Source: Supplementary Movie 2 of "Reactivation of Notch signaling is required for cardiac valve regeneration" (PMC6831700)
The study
The authors use a drug-inducible genetic system to kill heart valve cells in larval and adult zebrafish, then examine heart function, signalling and what happens to the valves afterwards.

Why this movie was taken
It shows flow inside the heart of a live gSAIzGFFD703A/UAS-E1b:NfsB-mCherry embryo at 4 days post fertilization, after metronidazole treatment. This Gal4 line drives nitroreductase-mCherry in valve endocardial cells; nitroreductase makes cells sensitive to metronidazole. The methods give 10 mM for 20 h for this line. Movie 1 is the untreated comparison. The view is a single greyscale brightfield panel from a high-speed camera, with no fluorescence shown. Printed captions, including "forward fraction" (blue) and "reverse fraction" (red), name the flow phase being shown; the authors counted frames of forward, null and reverse flow at the atrioventricular canal per heartbeat. No structures are labelled in the two frames seen. Frame rate, playback speed and scale are not given; many frames are repeats.

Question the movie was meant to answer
How is a heartbeat divided between forward, absent and reverse blood flow at the atrioventricular canal in a treated embryo?

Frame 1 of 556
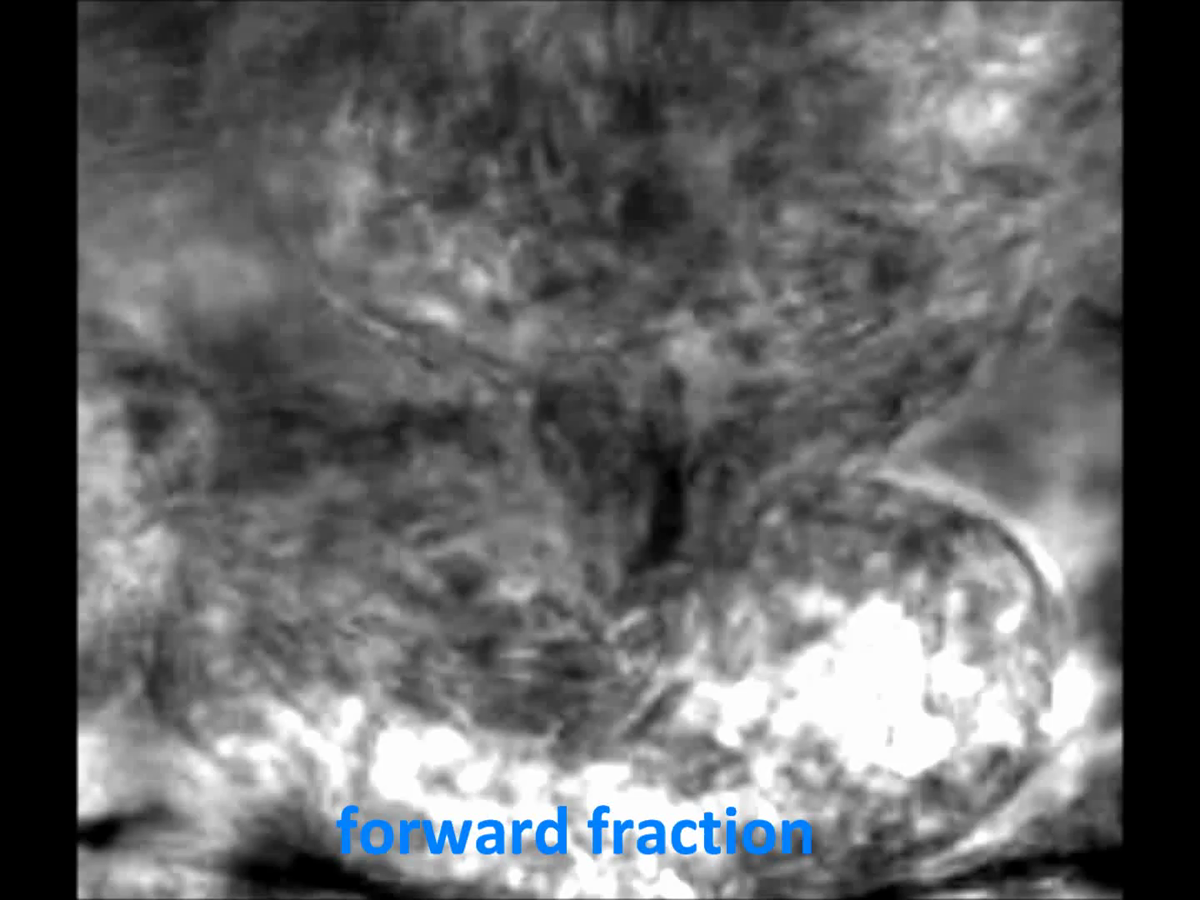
This is the two-chambered heart of a living zebrafish at 4 days, in which the atrium contracts first and pushes blood through the narrow atrioventricular canal into the relaxed ventricle. The ventricle then contracts toward the outflow tract. From other work, endocardial cells lining the canal are building young valve leaflets at this age, and these close the canal as ventricular pressure rises. With too little valve tissue, the contracting ventricle would be expected to push some blood back into the atrium.

In this embryo, valve endocardial cells carried nitroreductase, which turns metronidazole into a toxic product inside them. The movie asks how well the canal still directs flow after that treatment, but without fluorescence it cannot show which cells died.

The authors' caption places the heart in its forward phase, when the atrium should be emptying and the ventricle filling. A single frame cannot confirm the direction. One rounded chamber is clear, bounded by a thin, smooth, curved wall and probably packed with blood cells, whose grainy texture shows in brightfield, although saturation hides many of them. The canal probably lies in the darker tissue between this chamber and the mottled region beside it. Neither chamber can be named with confidence yet, and no leaflets can be resolved.

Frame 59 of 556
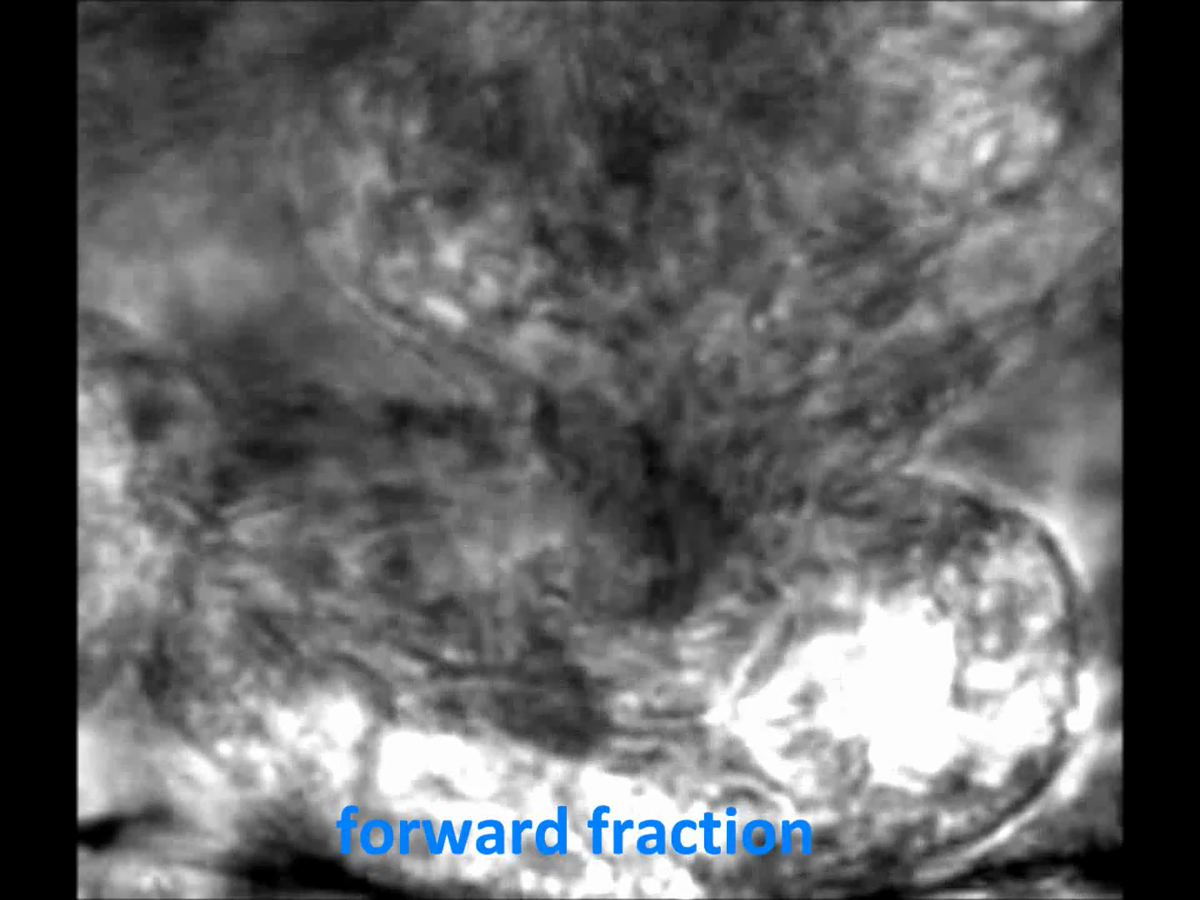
Blood is moving from the atrium into the ventricle, slowly at first and then three to four times faster by the end of this interval. Grainy texture, probably blood cells, drifts through the mottled chamber toward a dark funnel and on through it, so the direction agrees with the authors' forward score. That makes the mottled chamber the atrium, the funnel the atrioventricular canal, and the chamber beyond it the ventricle.

The rounded lobe is therefore only one end of the ventricle. Some blood also drifts past the canal toward the opposite end, so the ventricle extends to both sides of its inlet. The tapered streaks beside the rounded lobe lie inside this one chamber and are probably blood.

The rounded end wall moves slightly outward while the atrial side wall hardly moves. Filling has therefore probably begun before the atrium contracts strongly, as in early filling by ventricular relaxation, known in zebrafish as the E wave [PMC2773122]. The venous part of the atrium is out of view, so an earlier contraction there is possible.

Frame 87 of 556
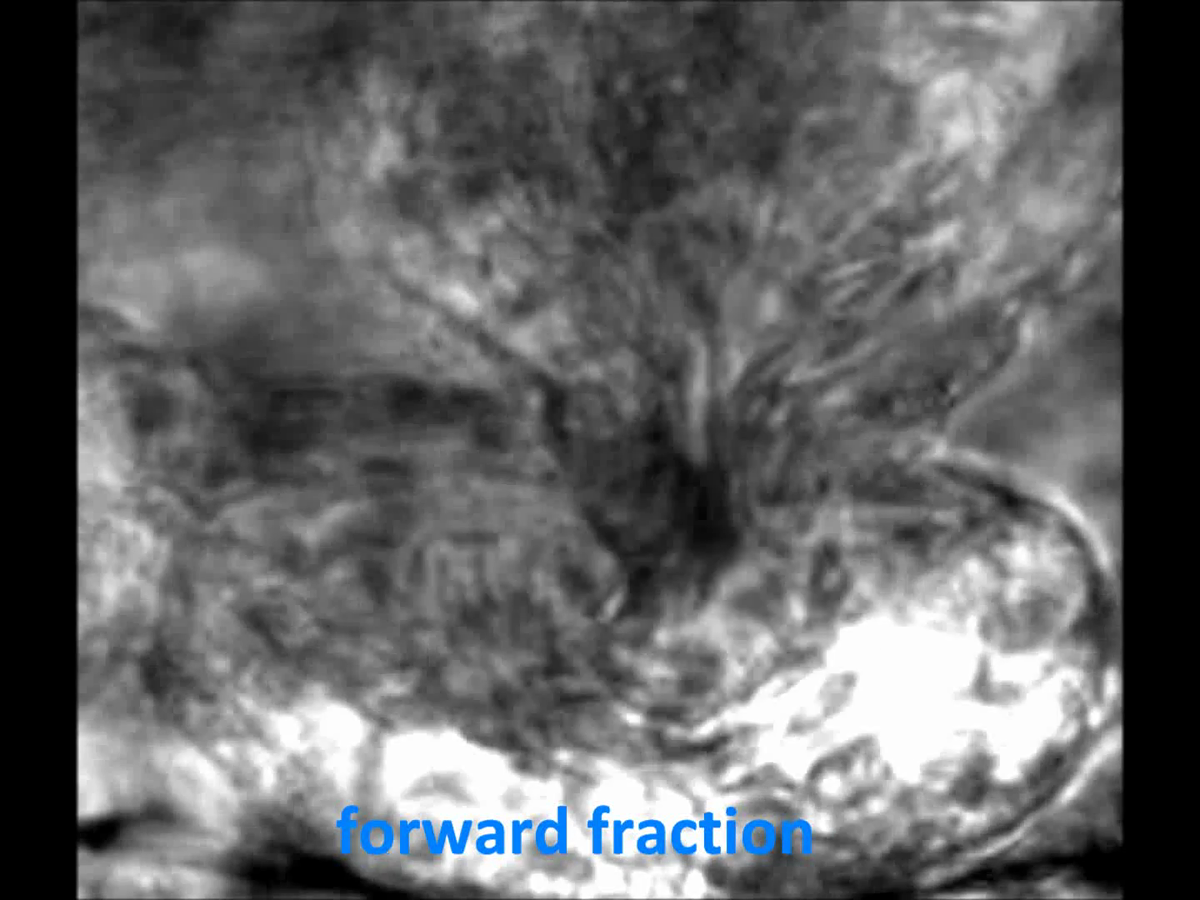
Blood streams faster from the atrium through the atrioventricular canal, roughly doubling its speed there. In the atrium, the grainy texture stretches into streaks, probably blood cells blurred by speed, that converge on the dark funnel and move toward it. Such convergence is expected where a wide chamber empties through a narrow opening.

The ventricle's rounded end wall keeps moving outward, as a filling chamber should. The atrial side wall shifts only slightly inward, so strong atrial contraction is still not evident and most of this flow is probably early filling into a relaxing ventricle.

A short, bright edge appears at the funnel's ventricular end, possibly canal lining or remaining leaflet tissue. Beyond the inlet, blood is harder to follow because its texture changes quickly, but part of it still moves toward the end of the ventricle opposite the rounded one.

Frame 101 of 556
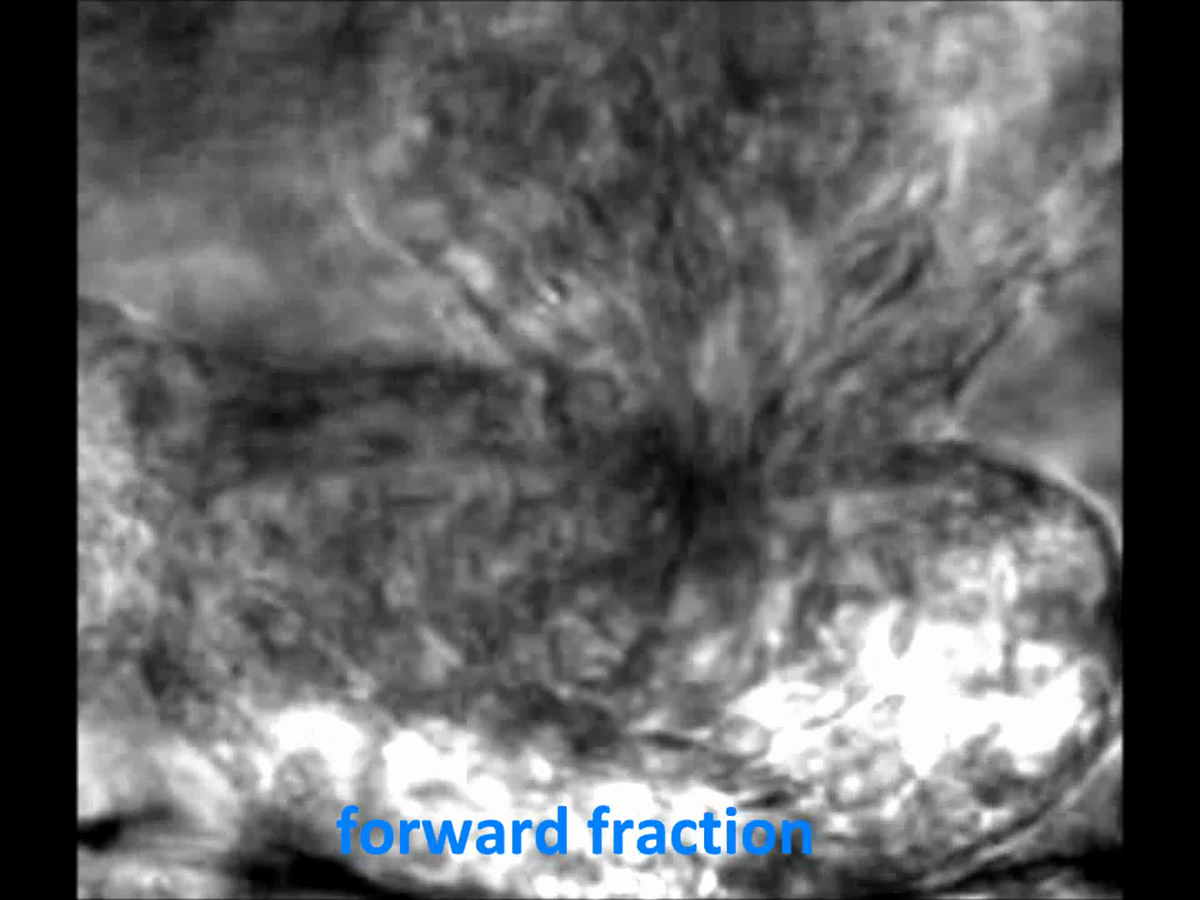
Blood keeps accelerating from atrium to ventricle while the canal itself is drawn back toward the atrium. The funnel briefly narrows to a dark slit, then its sharp sides blur and its apex shifts atrially, as grainy texture, probably blood cells, spreads into the space just beyond it. A filling ventricle pushing the canal back, or atrial muscle shortening and pulling on it, could both do this; canal tissue leaving the focal plane would also blur the edges.

The ventricle's rounded end wall now moves outward faster than before, so filling is speeding up. Grainy texture lies on both sides of the canal mouth and blood moves away from it toward both ends. The atrial side wall is only starting to move inward.

The short bright edge shifts toward the canal axis and is then lost, so it may have been a passing blood cell rather than the lining or leaflet I suggested. No blood moves back toward the atrium.

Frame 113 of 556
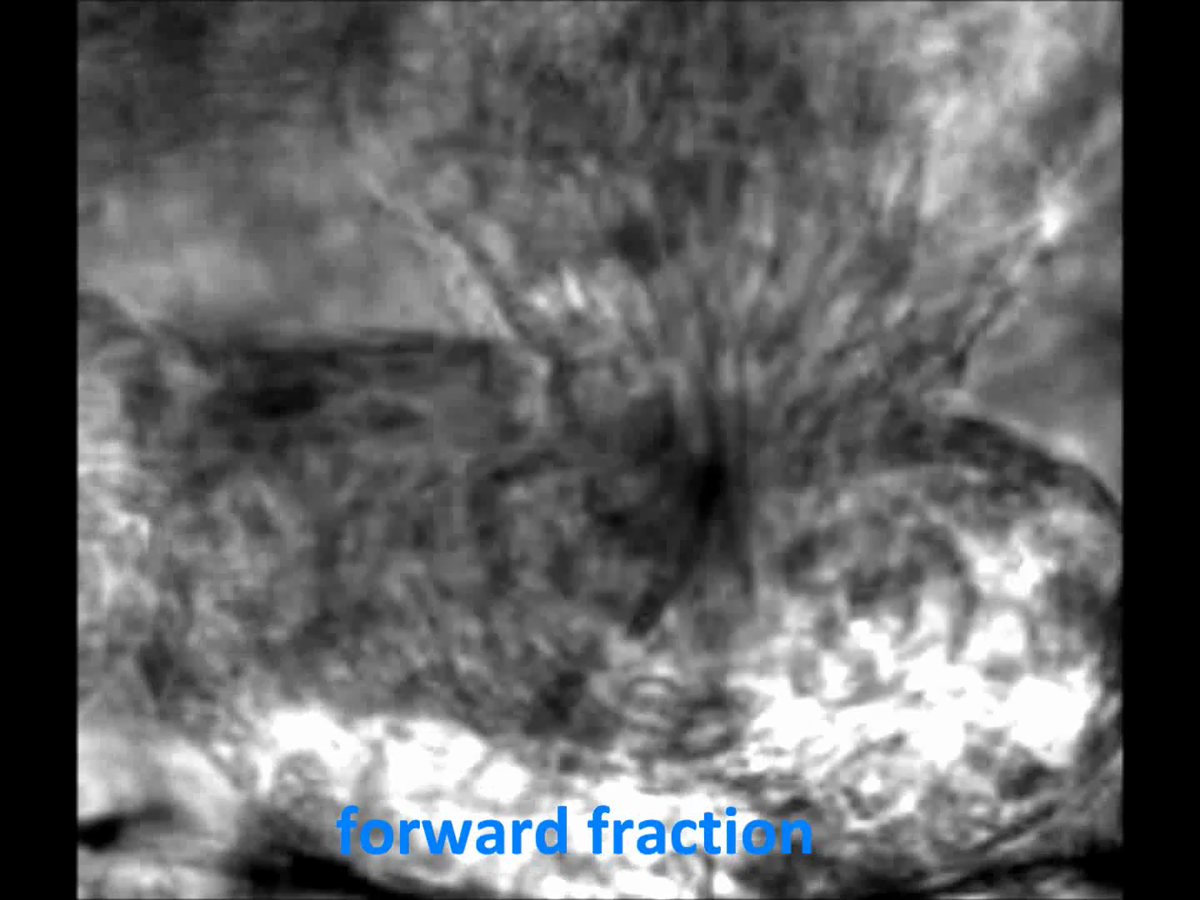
Forward filling reaches its fastest, with blood entering the ventricle as a narrow stream. In the atrium, streaks of probable blood cells become finer and more aligned, and move toward the canal about four times faster than at the end of early filling. The atrial side wall now shifts inward, so atrial muscle shortening is probably what drives this surge.

Dark bands lengthen through the canal into the ventricle, ending in a curved tail. These could mark the stream's edges or canal lining and remaining valve tissue drawn along it; no leaflet can be identified. Beyond the inlet the blood divides, part toward the rounded end and part toward the opposite end.

The ventricle's end wall bulges farther out, and its shoulders on both sides of the canal rise toward the atrium. Atrial shortening probably helps pull the junction back while the ventricle expands.

A curved dark band forms in the ventricle beside the stream. It may be blood turning away from the inlet, or ventricular wall coming into focus. No reversal is evident.

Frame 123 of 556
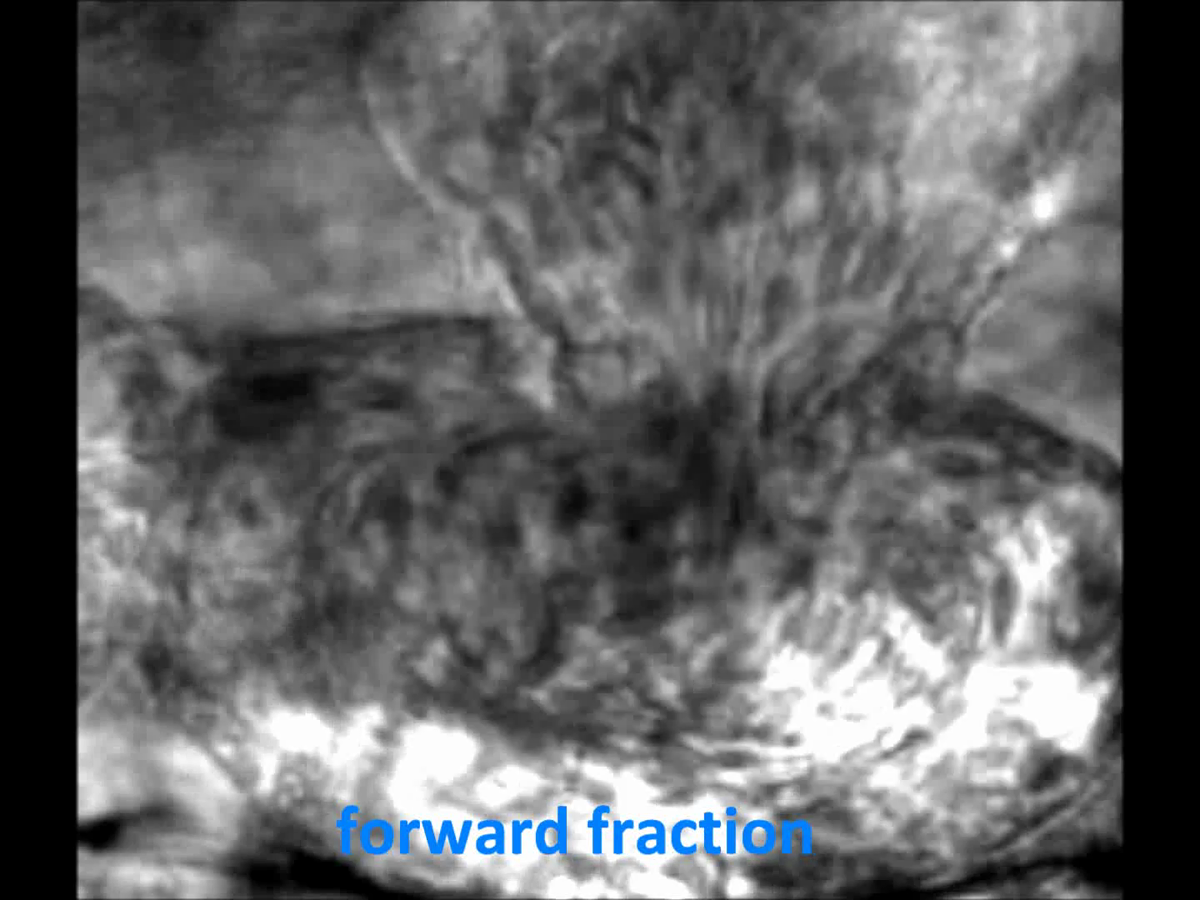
The atrium is actively squeezing blood into the ventricle. Its side wall sharpens and moves clearly inward above the canal, stronger evidence of muscle shortening than the slight shifts I noted before, while the ventricle's shoulders rise a little farther toward it. Streaks of probable blood cells in the atrium keep moving toward the canal near their fastest speed. Together these changes support the authors' forward score, although in the canal itself the texture changes too quickly to follow.

Inside the ventricle, the narrow stream's dark tail first slants toward the wall facing the canal, then breaks up. Curved streaks of probable blood cells spread along that wall, as expected if incoming blood strikes it and turns aside. The curved band beside the stream also reshapes and disappears, so it was more likely moving blood than ventricular wall; the vanished tail likewise argues against a fixed leaflet.

Rounded tissue and arching lines now border the atrial side of the canal. They could be canal lining, remaining valve tissue or curving blood paths. Streaks still converge there, with no sign of closure or reversal.

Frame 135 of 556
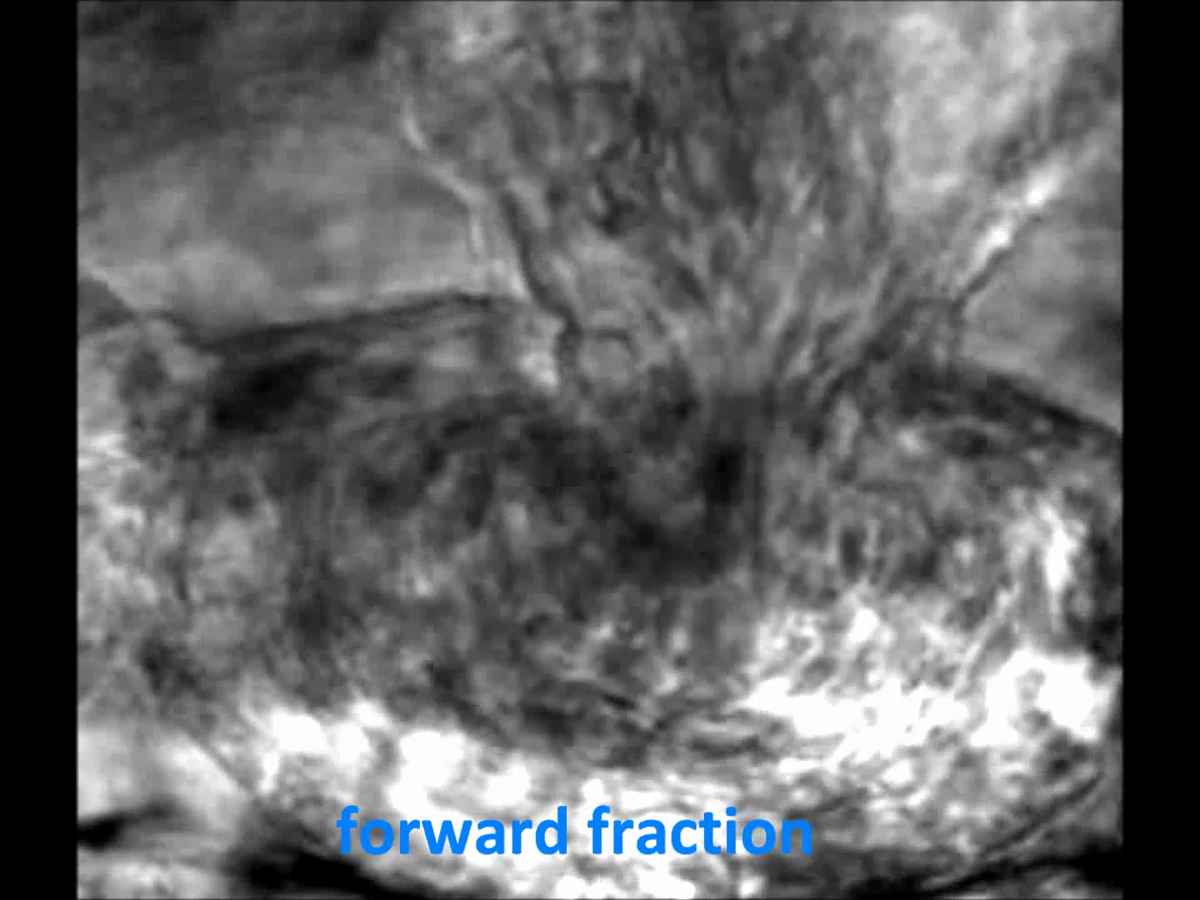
The atrium keeps squeezing, and its shortening muscle appears to be drawing the canal and nearby ventricle toward it. Its side wall moves farther inward and steepens, narrowing the chamber into a cone, while the ventricle's shoulders rise again. Streaks of probable blood cells still converge on the canal, so blood is probably still entering the ventricle.

Inside the ventricle, the long streaks away from the inlet give way to shorter, more separate grains. Blood there is probably slowing and mixing after turning from the far wall, although cells moving along the line of sight would look similar.

The rounded structure on one side of the canal keeps its form and place beside the atrial wall, favouring canal tissue over passing blood, whereas the arching lines opposite it vanish and were probably blood paths. Just inside the ventricle, a dark U-shaped band forms; it may be the incoming stream's edge or displaced valve tissue. Neither closure nor reversal is evident.

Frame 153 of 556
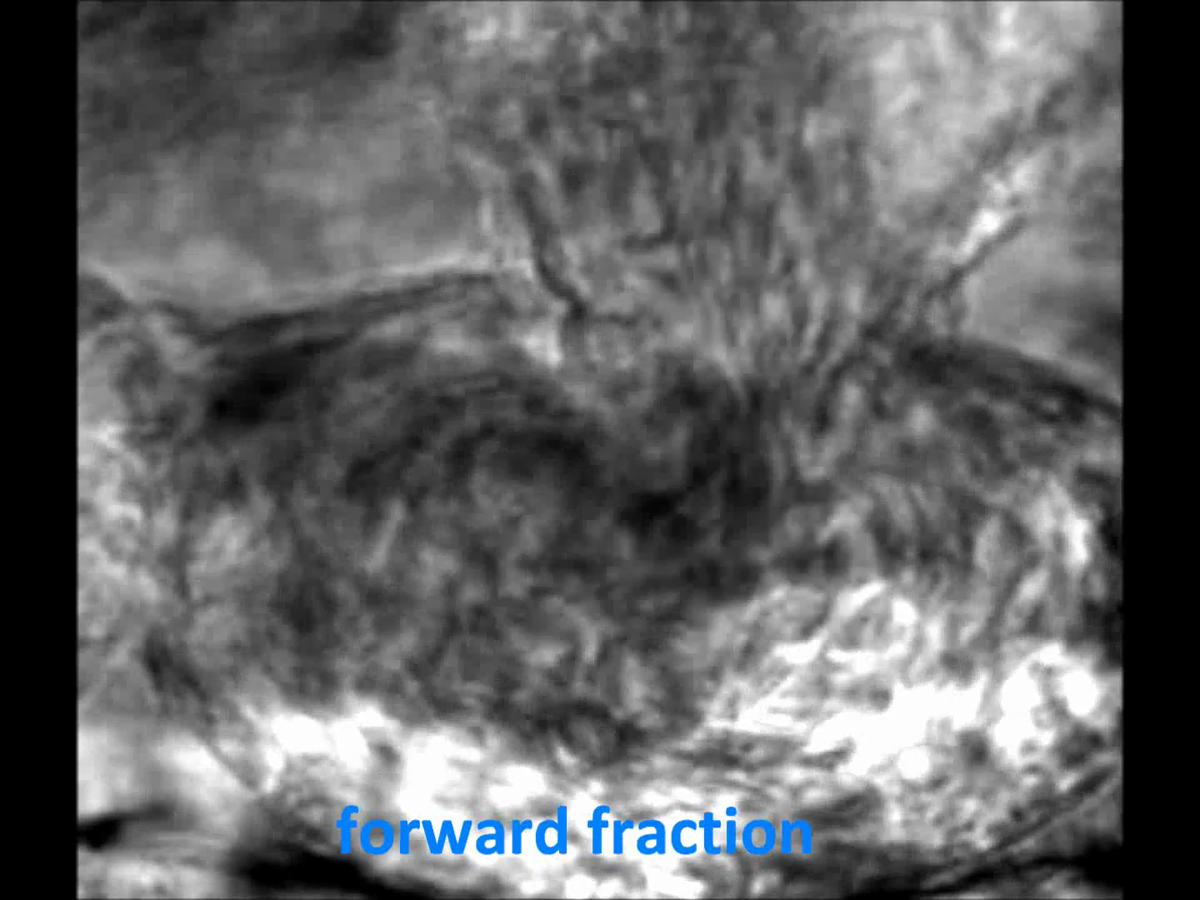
The atrium is reaching the end of its shortening, and blood still enters the ventricle in a strong stream. The atrial side wall moves a little farther inward, and both ventricular shoulders rise again toward the atrium. Streaks of probable blood cells still move toward the canal, but about a third more slowly than at their fastest, so inflow is past its peak.

Within the ventricle, curved bands arc around a paler centre on one side of the inlet, while slanting streaks form on the other side. Incoming blood is turned aside both ways: away from the rounded end it runs along the wall facing the canal and then bends back toward the canal side. It may be recirculating, although I cannot follow a complete turn. This movement weakens through the interval.

The dark U-shaped band breaks up and re-forms differently, so it was more likely stream edge than displaced valve tissue. By contrast, a pale strip on the ventricular side of the canal keeps its place and later shows a hooked end. It is a better candidate for canal lining or surviving leaflet, but does not close the canal.

